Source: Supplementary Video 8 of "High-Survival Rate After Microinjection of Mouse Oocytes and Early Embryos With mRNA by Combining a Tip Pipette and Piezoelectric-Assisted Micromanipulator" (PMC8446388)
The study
The authors combine a fine-tipped glass injection pipette with a piezo-assisted micromanipulator, which gives small impulses to help the pipette through the zona pellucida (the coat around the embryo) and the cell membrane. They try the method on mouse oocytes and embryos of several stages, from ICR mice.

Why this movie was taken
It is one of a series demonstrating the procedure, one stage per video; this one is the four-cell embryo. The liquid injected in the study is mRNA encoding GFP, delivered to the cytoplasm. The movie is a single transmitted-light view on an inverted microscope, with no fluorescence, so GFP is not seen. Several embryos lie in a drop of M2 medium under oil. The wide, blunt pipette on the right is the holding pipette; the thin, pointed one on the left is the injection pipette. Scale bar 73.5 µm. No clock is printed and the frame interval is not stated.

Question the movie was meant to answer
How are the cells of four-cell embryos injected with this set-up, and how do the embryos look during and after injection?

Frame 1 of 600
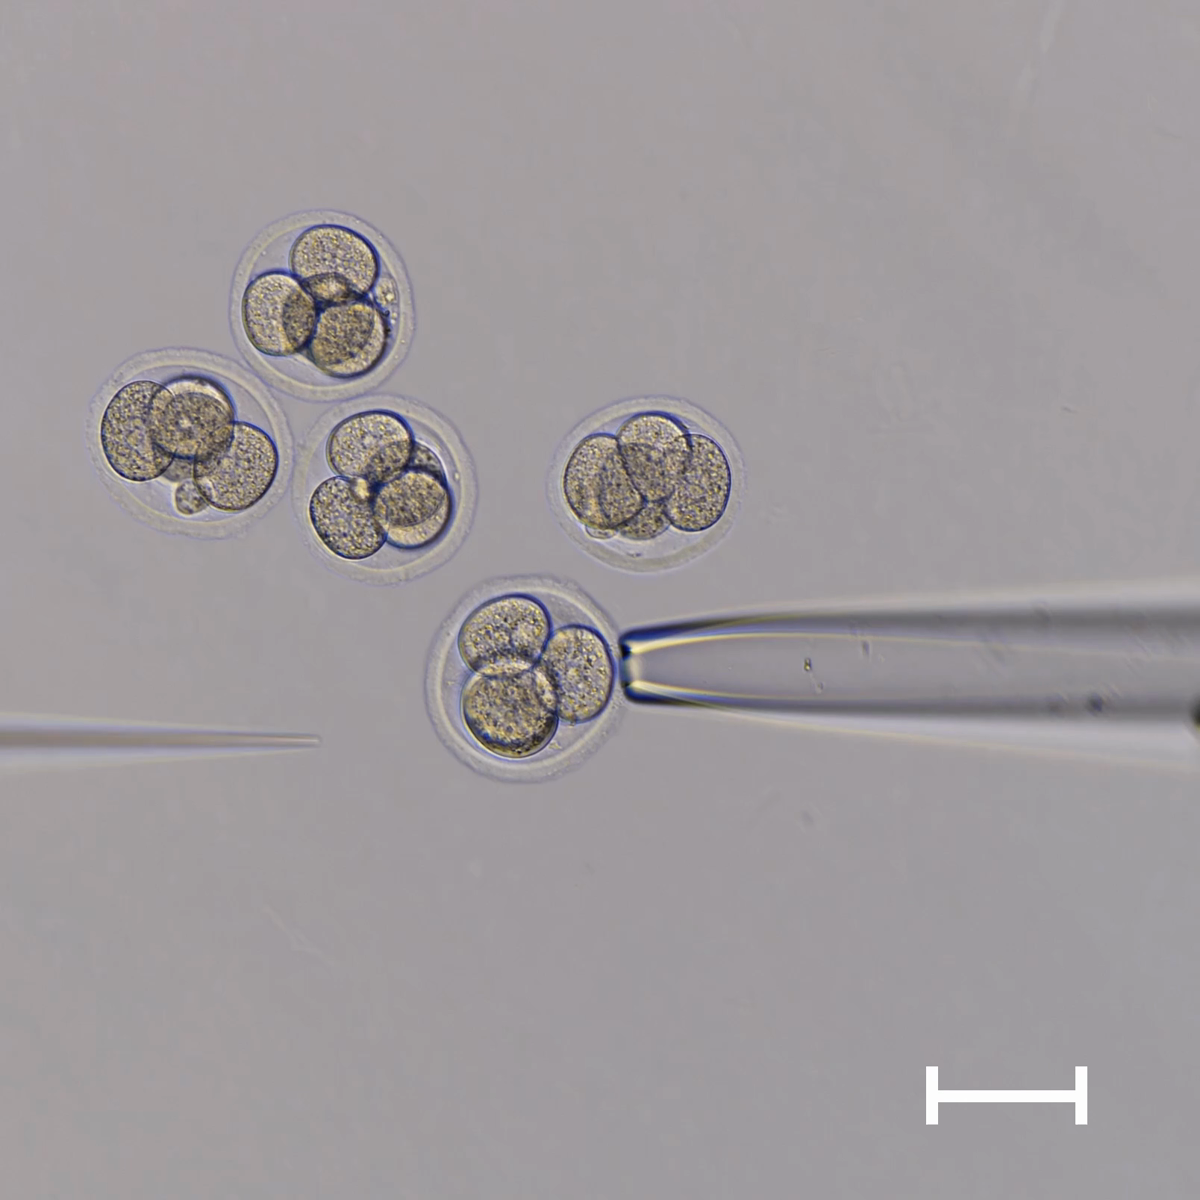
These are four-cell mouse embryos, each made of separate blastomeres inside a zona pellucida, the elastic glycoprotein coat that keeps the loosely attached cells together. In mouse, the embryo's own genome is already active by this stage and cleavage divides the egg's cytoplasm without growth. The cells have not compacted: they are round, about 40 µm across, with sharp outlines and small contact areas, and fluid-filled perivitelline space separates them from the zona. Some overlap, so only three are distinct in the embryo beside the holding pipette; the fourth probably lies beneath them. The small body in the leftmost embryo is probably a polar body or a cell fragment.

Injected mRNA can be translated by cytoplasmic ribosomes without entering the nucleus, but each blastomere has its own membrane, so labelling the whole embryo should require entering each cell. The test is whether the pipette can cross the zona and a deformable plasma membrane, deliver fluid, and leave a hole that the cell reseals.

The embryo is still untouched by the injection pipette, which waits outside the zona. Its coat is smooth and nearly circular at the holding pipette, and its granular cytoplasm fills intact, rounded cells, with no sign of swelling or lysis, giving a baseline for judging injury.

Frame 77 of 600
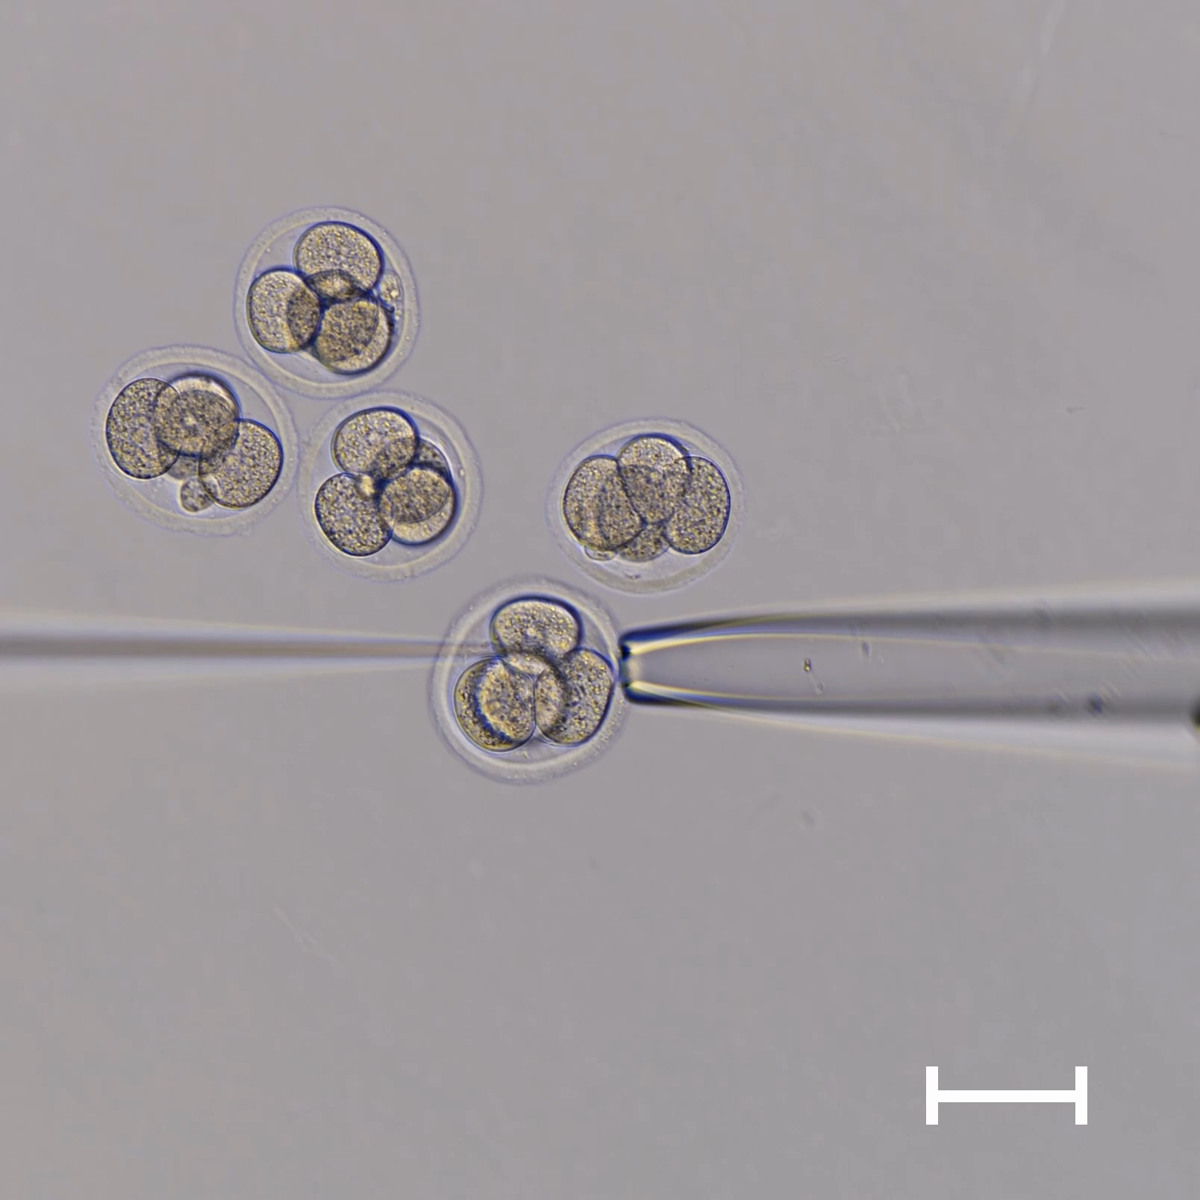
The zona has now been crossed, and the embryo has kept its overall shape. The pipette first met the coat near its upper edge, and by the time it had been brought lower the whole group of blastomeres had turned clockwise. The cells kept their contacts as they turned, so the embryo was probably rolled to present a chosen cell. The turn also exposes a second outline behind the lower-left blastomere, supporting the idea of a hidden fourth cell.

The pipette shaft then passes through the coat to the lower edge of the upper blastomere, while the zona bends in only slightly at the tip and stays nearly round. This suggests local piezo cutting rather than forcing the elastic coat far inward, though the impulses themselves cannot be seen. The near edge of the upper blastomere has been pushed about 5 µm toward the holding pipette and the cell has flattened without widening, so its soft cortex is yielding to the tip. That is what an unbroken membrane would do: there is no clear sign yet of breach, leakage or lysis.

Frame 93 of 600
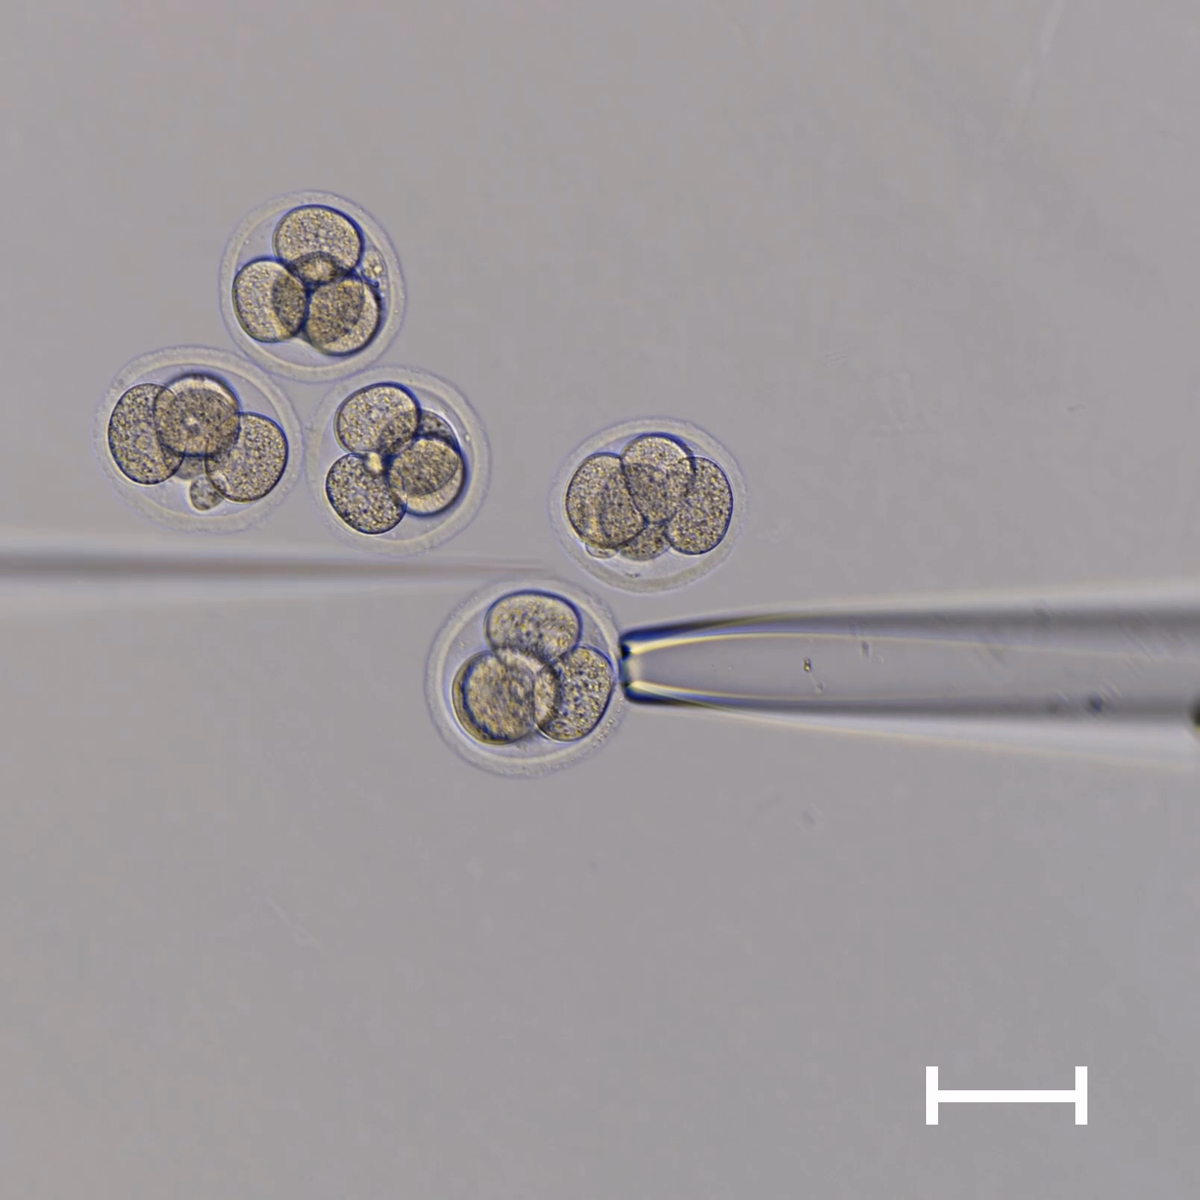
The upper blastomere is probably breached and injected at the start of this interval, and it comes through the pipette's withdrawal without visible injury. While the shaft holds still, the cell edge that had been pushed in slides back along it and the granules shift in this cell more than in its neighbours. A membrane that suddenly gives way, with a little fluid entering, would explain both. The amount must be small: the cell ends only about 1 µm wider than before contact, and mRNA itself cannot be seen.

The tip then leaves quickly, and neither the cells nor the coat is visibly dragged after it. The upper blastomere keeps its sharp outline and granular cytoplasm, with no leakage into the perivitelline space, so the hole has probably resealed: in other animal cells, calcium entering through a wound triggers membrane fusion and cortical actin repair (PMC8509258). The zona is acellular and cannot heal this way, but any hole is too narrow to see and the coat still holds its round shape.

The lower-left blastomere now overlaps the hidden cell more completely, suggesting a slight roll of the embryo. The tip has moved to the coat's upper edge, perhaps to turn it toward another cell. Two waiting embryos were displaced as the pipette rose, yet their blastomeres kept their arrangement, showing how the zona shields loosely attached cells.

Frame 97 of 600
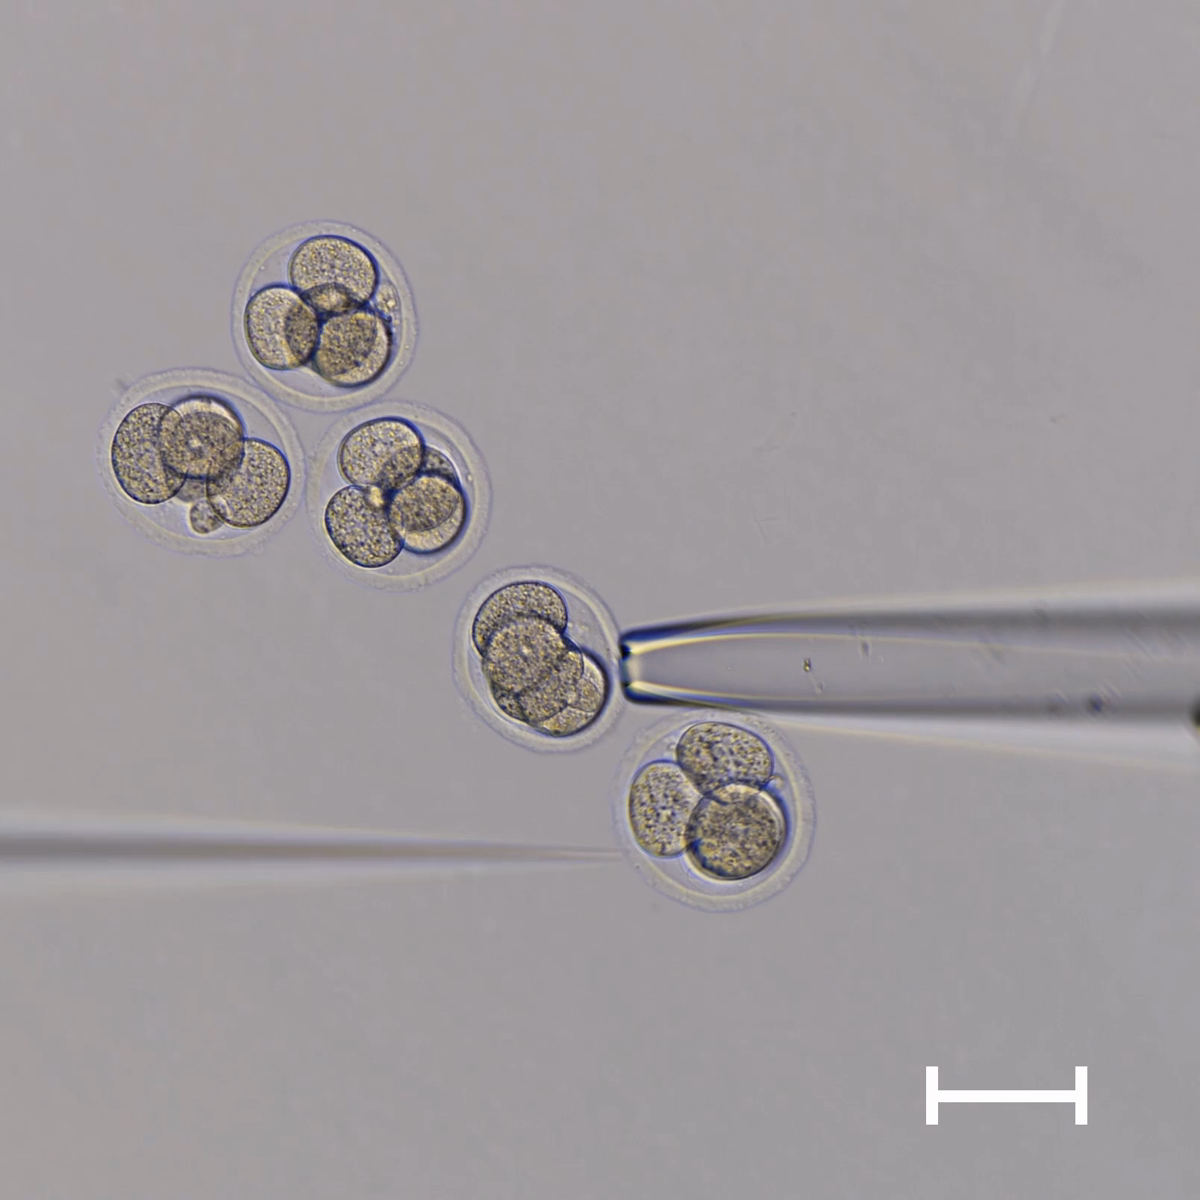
The first embryo survives release from the holding pipette as an intact unit, and an untouched embryo replaces it for the next injection. The tip's move to the coat's upper edge was therefore the start of this exchange, not a turn toward another cell as I had suggested.

The first embryo is swept below the holding pipette and appears to turn about a quarter counterclockwise, which would put the probably entered blastomere on the left. All its visible cells remain round and granular, with clear perivitelline space, so any membrane wound has apparently not reopened. This shows only early survival, not delivery. If just one cell received mRNA, GFP should appear in it and its descendants: gap junctions generally form at the eight-cell stage and are too narrow for mRNA.

The replacement embryo rolled as it arrived, so its cells now overlap more steeply. The coat probably carries most of the handling force, sparing the weak, pre-compaction contacts between blastomeres.

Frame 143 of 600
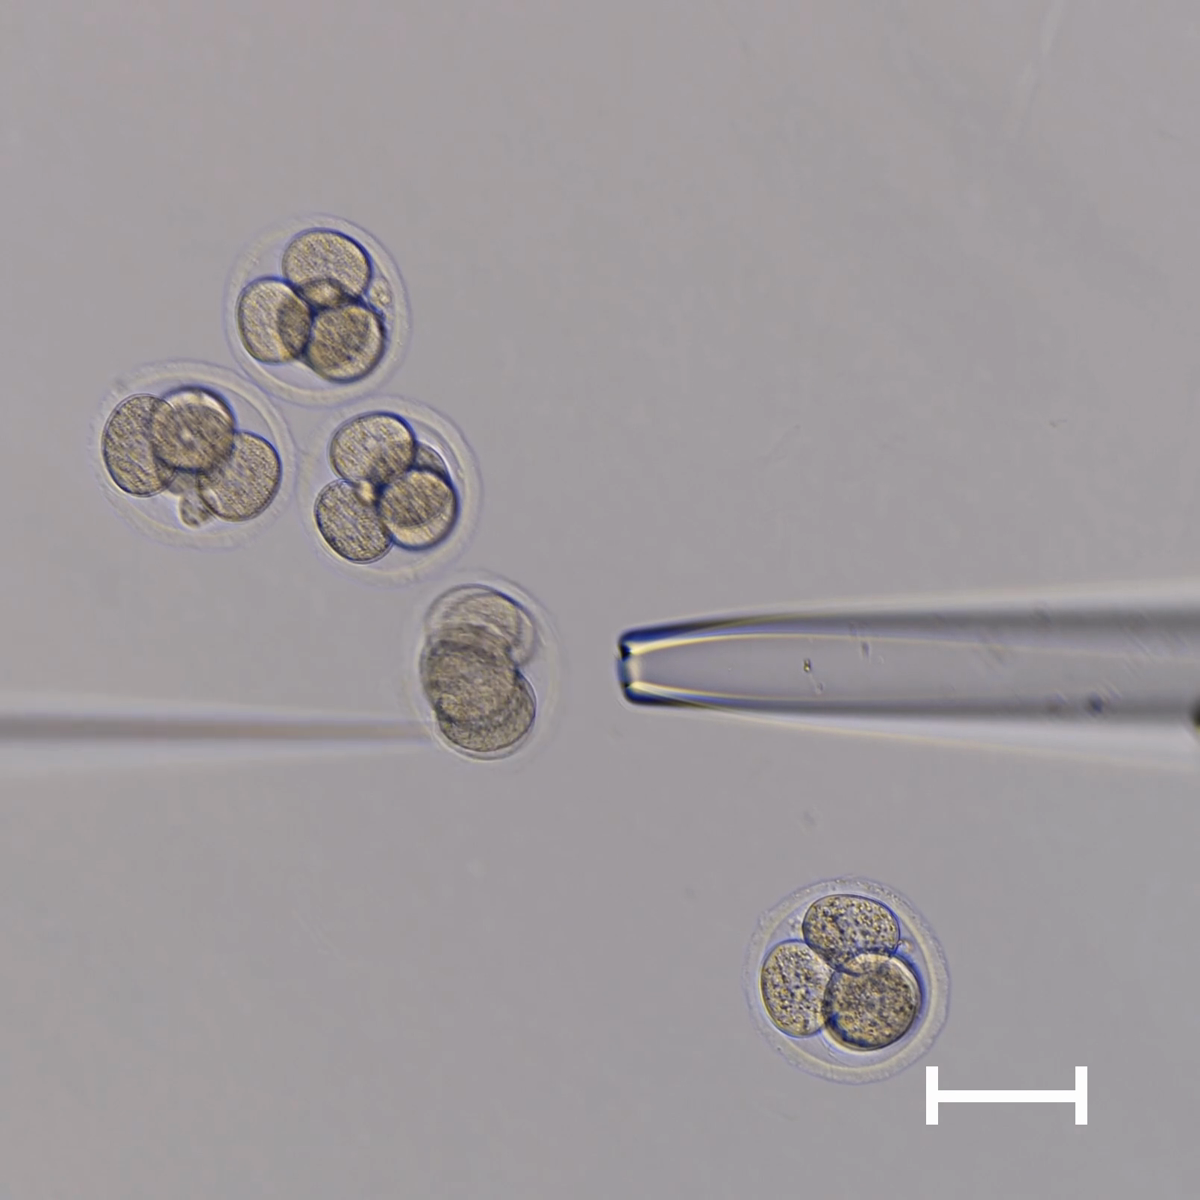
The replacement embryo is being turned before injection, and its cells move as one group with the zona. It first stays at the holding pipette, then shows several different faces in quick succession while the injection pipette works around its lower and upper edges; nothing shows the tip entering a cell. These turns bring out overlapping cells lying at different depths, consistent with the crossed, tetrahedral arrangement common in four-cell mouse embryos. That geometry probably explains why a blastomere is so often hidden, and why the embryo must be rolled to reach each one.

The zona does not shield the cells completely. After the first turn, the blastomere facing the holding pipette is drawn into a blunt cone pointing at its mouth, probably because suction pulls the porous, elastic coat and the cell against it. The cell is round again once a further roll moves it away from the mouth, with no bleb or leak, so its soft cortex was strained and recovered elastically. The embryo is now off the holding pipette and moving, so its smeared outlines do not mean compaction or membrane damage.

The first embryo was carried farther away early on and has since rested with sharp, granular cells and no delayed swelling or lysis, extending the evidence for short-term survival.

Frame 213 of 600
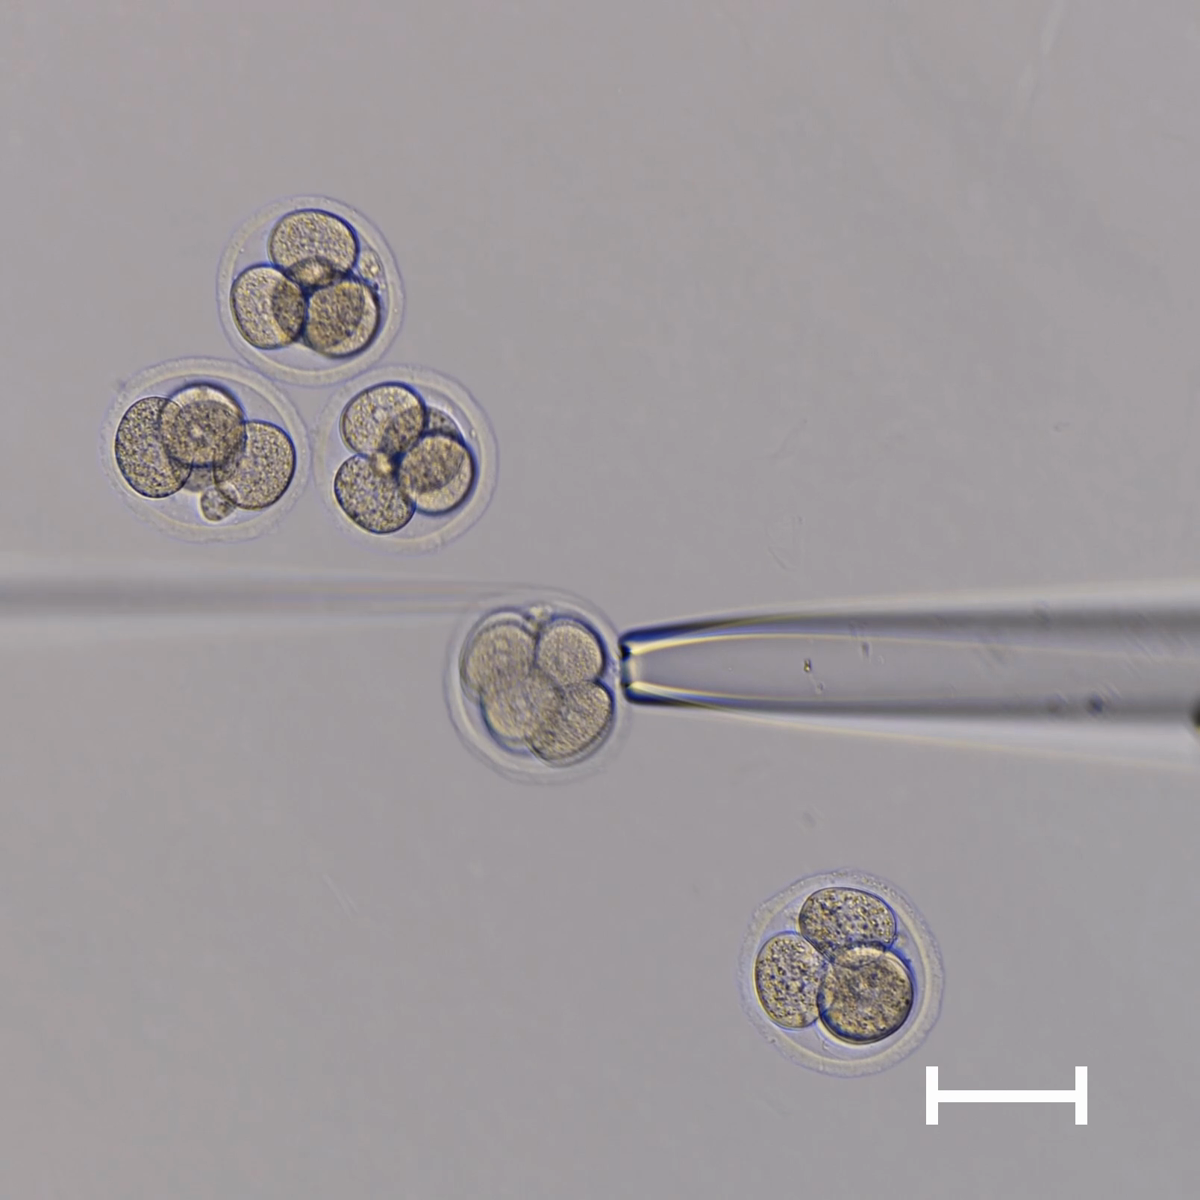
The second embryo is now turned so that all four blastomeres can be seen side by side, and the lower-left one is probably injected. This confirms that the cell hidden in earlier views was a matter of orientation. A pale round area with a central spot in several cells is probably an interphase nucleus with its nucleolus. mRNA needs only the surrounding cytoplasm, so the nucleus can be spared.

The pipette stops outside the zona, advances through it, and presses on the lower-left blastomere while the coat remains round. That cell's edge is pushed in about 7 µm, roughly a third of this being movement of the whole embryo. Shortly before the tip leaves, while the shaft is still, the cell's granules shift suddenly and a streak appears in line with the tip, near the nucleus, and its edge begins to slide back. The neighbours change less, so the membrane has probably given way and a little fluid has entered this cell, though mRNA itself cannot be seen.

The tip then withdraws, the cell regains its rounded edge, and the pipette returns at the coat's upper edge, pushing the embryo slightly down. The late softer outlines probably reflect that movement, not damage: all four cells remain separate and rounded, with no leakage, consistent with a resealed membrane. The first embryo still shows no delayed lysis.

